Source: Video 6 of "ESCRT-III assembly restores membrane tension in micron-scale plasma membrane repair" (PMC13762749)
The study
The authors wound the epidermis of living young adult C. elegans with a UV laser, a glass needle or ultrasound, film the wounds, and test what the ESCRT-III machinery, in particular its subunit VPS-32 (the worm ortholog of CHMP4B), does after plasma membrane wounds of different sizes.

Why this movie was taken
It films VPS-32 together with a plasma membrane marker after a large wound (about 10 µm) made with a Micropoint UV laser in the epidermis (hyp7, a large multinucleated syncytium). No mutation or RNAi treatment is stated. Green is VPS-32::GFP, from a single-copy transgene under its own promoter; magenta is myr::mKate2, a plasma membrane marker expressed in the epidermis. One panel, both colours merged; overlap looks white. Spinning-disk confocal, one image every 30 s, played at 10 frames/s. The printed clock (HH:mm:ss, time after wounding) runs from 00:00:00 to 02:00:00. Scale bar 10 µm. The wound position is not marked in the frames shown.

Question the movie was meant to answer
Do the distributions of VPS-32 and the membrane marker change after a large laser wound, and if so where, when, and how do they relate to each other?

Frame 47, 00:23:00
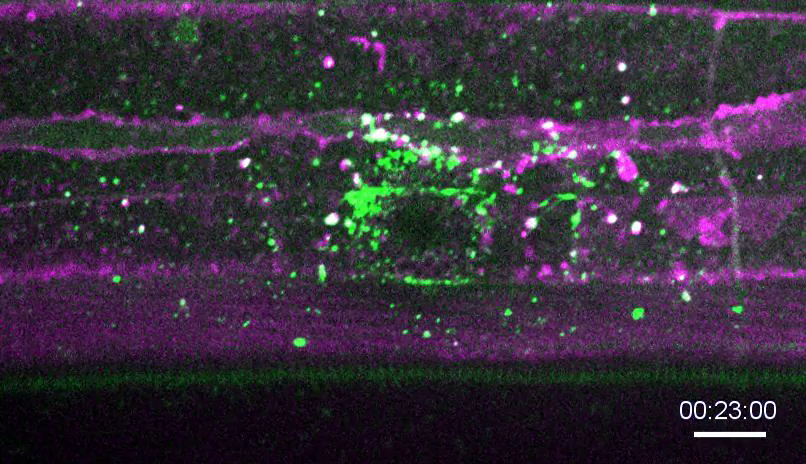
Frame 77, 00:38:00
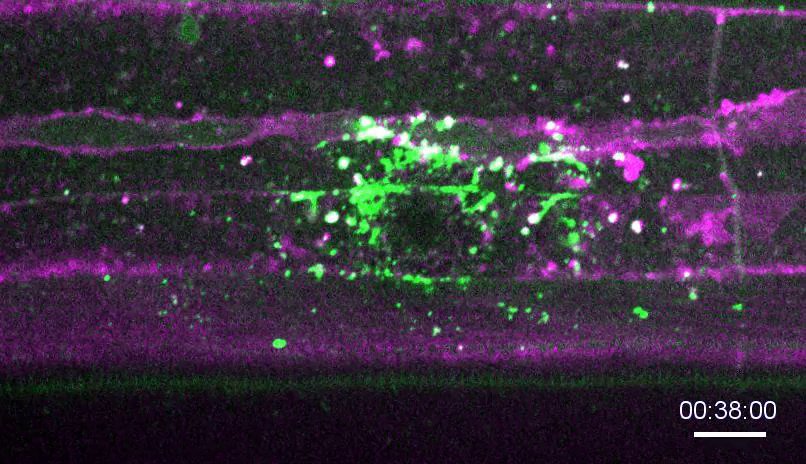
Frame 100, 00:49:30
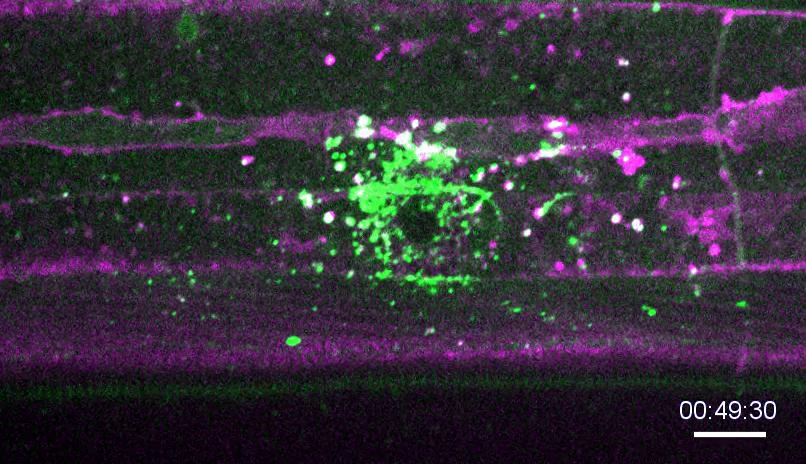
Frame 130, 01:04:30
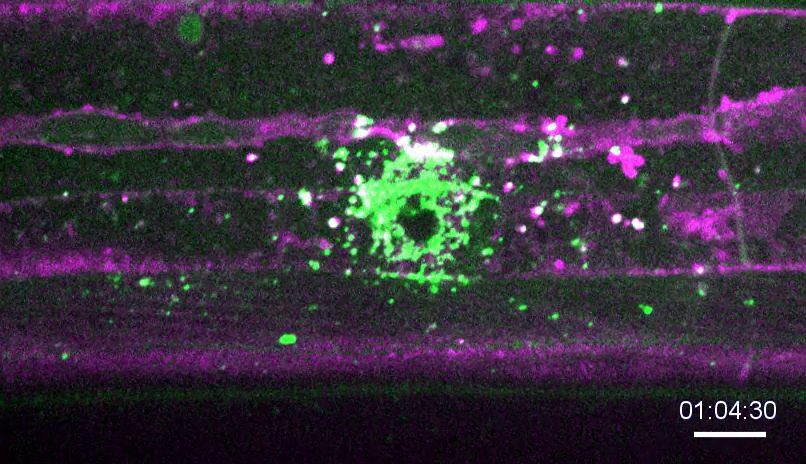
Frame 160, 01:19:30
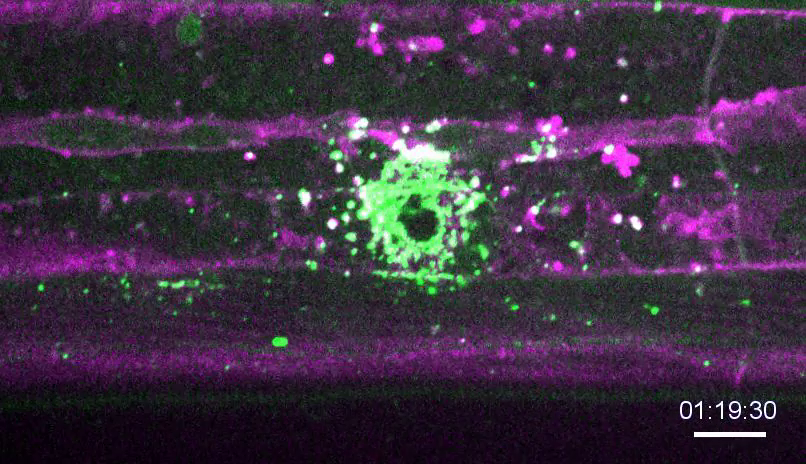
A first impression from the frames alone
The inner VPS-32 collar starts abruptly after a lag of about 40 minutes and spreads round the hole from one starting point. Seen: from 11 to 41 min the inner wound margin holds few VPS-32 puncta, although strong arcs and a dense mass already exist. Between 41 and 44.5 min puncta fill the margin beside the dense mass. Filling then proceeds round the muscle-facing side and the collar closes by 01:04:30. Over the same minutes the outlying strands shorten. Inference: early calcium entry alone does not predict such a late, polarised start. A second trigger is possible, such as membrane reaching the rim, a change in actin, or VPS4-released subunits passing a threshold. A small focus change near 41 min is an alternative.

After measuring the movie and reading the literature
Wound collar forms after a late, sharp rise
Round one large wound in a worm's skin, the repair protein VPS-32 leaves the inner rim almost empty for about 40 minutes and then fills it within about 20 minutes, with the membrane marker building up more slowly; a single starting point on the rim was neither shown nor ruled out.

What could not be tested comes first: there is no z-stack of this wound, no reporter of actin, calcium or tension, and no second animal with the same delay. The trigger stays unknown.

A large laser wound in the worm's skin syncytium is eventually ringed by the ESCRT-III protein VPS-32. The first reader saw the innermost ring start abruptly after some 40 minutes and travel round the hole from one point. The timing is right for this wound. The travelling is not established.

For half an hour the zone 2.5-5 µm from the hole centre stays flat in green, while arcs and a dense mass already stand farther out. It then bends sharply upward at 38-41 minutes, and the wound area gains VPS-32 about seven times faster than before. The order is not cleanly outside-in, since the innermost ring bends at 39 minutes.

Round the rim, filling begins at the upper and lower right and is late beside the dense mass that was supposed to seed it. A one-start model fits no better than shuffled blocks. But waves planted in the real traces were mostly missed unless they took about 20 minutes, so a modest spread remains possible.

The membrane marker rises in the same rings. Fits place it 1.5-2.5 minutes after VPS-32; measured by fraction of final rise it lags more, and it also lags in the needle wound, 2 of 2 two-colour films. Five of 24 sectors show the reverse, and the dimmer red channel is detected later. Still, this argues against membrane arrival as the trigger and agrees with the authors' finding that VPS-32 recruitment survives blocked vesicle traffic.

A focus artefact is not fully excluded. The worm moved at 39.5-41.5 minutes and green contrast elsewhere fell slowly, although red contrast stayed level and the collar persisted. An inward sweep was too slow to see, and the fading strands hold too little protein.

Other films give a clear lag in 1 of 3 (about 15 minutes), a weak one in 1, and one that cannot be judged; none waits 40 minutes. A small wound gains its spot by 2.5 minutes.

The paper describes progressive accumulation ending in a ring, with recruitment separable from maturation; its figures could not be opened. Earlier work in this cell saw membrane markers build up from 15 minutes. What is left is a timing detail in one wound.

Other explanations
1. Focus or stage change. FOR: the animal moved at frames 80-84 (39.5-41.5 min, z 3.2-4.5), exactly at the break; equal z only at frames 3, 13-14 and 96. Annuli contrast rose from about 12 to 13 at 35-38 min, and green fine contrast outside the wound falls steadily, 11.2 to 9.4 from 36 to 48 min. AGAINST: red fine contrast is flat (13.4-13.6), seam-edge sharpness has no step, and the collar grows for 20 min and persists. The correlation check is no evidence: it barely responds to added blur. About 15%; local lifting of the wound into focus is not excluded.
2. Inward sweep of existing puncta. Flow is at most 0.04 µm/min inward at 40-52 min; planted shifts of 0.5-2 px were recovered. Larger jumps untested. About 10% as main source.
3. Subunits released from strands. Timing fits loosely; the two strands lose about 75 units, the core gains 377 by 54.5 min, an underestimate because of saturation. At most a contributor, about 15%.
4. Twitch strains the wound and triggers assembly. Timing fits, one case. About 8%.
5. Weak one-start spread (under about 12 min round the rim). Not excluded. About 25%, but not from the dense left mass.
6. Actin change. Not testable; first actin rings in this cell form by about 5 min (PMC7043892), too early for this switch, but later remodelling stays open.
Shares overlap.

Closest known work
Nearest, opened: PMC13762749 (source). Same: late circumferential VPS-32 assembly, overlap with membrane marker, recruitment separable from maturation. Left as new: a measured flat lag and break at the inner rim in one wound, green ahead of red in 2 of 2 movies.
PMC10176212 (opened, passages): same cell, needle wounds; PH::GFP and myr::mKate2 rise together at the wound edge from 15 min to 3 h, locally. Same slow local membrane build-up; no ESCRT timing in the passages read.
PMC13374510 (opened, passages): CHMP2B wave to laser damage in human cells, after dye entry has ended, insensitive to actin disruption. Small wounds.
PMC7043892 (opened, passages): hyp7 membrane reorganises in seconds, actin ring by 5 min. No ESCRT in the passages read.
PMC10200693 (search result only): long-lived ESCRT structures, not wounds.

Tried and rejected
Withdrawn after rechecking: that one-start spreading is excluded (planted waves of 8 min are missed in most trials), that green is never later than red (5 of 24 sector-bands), and that membrane arrival is the likely trigger (green leads). 
Rejected: seeding from the dense left mass (late onset there); a main inward sweep; strands as sole source; a brightness step (reference areas have no 40-min jump). 
Discarded measures: first angular map with false zeros, V2 angular onsets (poor tracking), focus correlation (insensitive to blur). Searches found no lagged ESCRT collar.

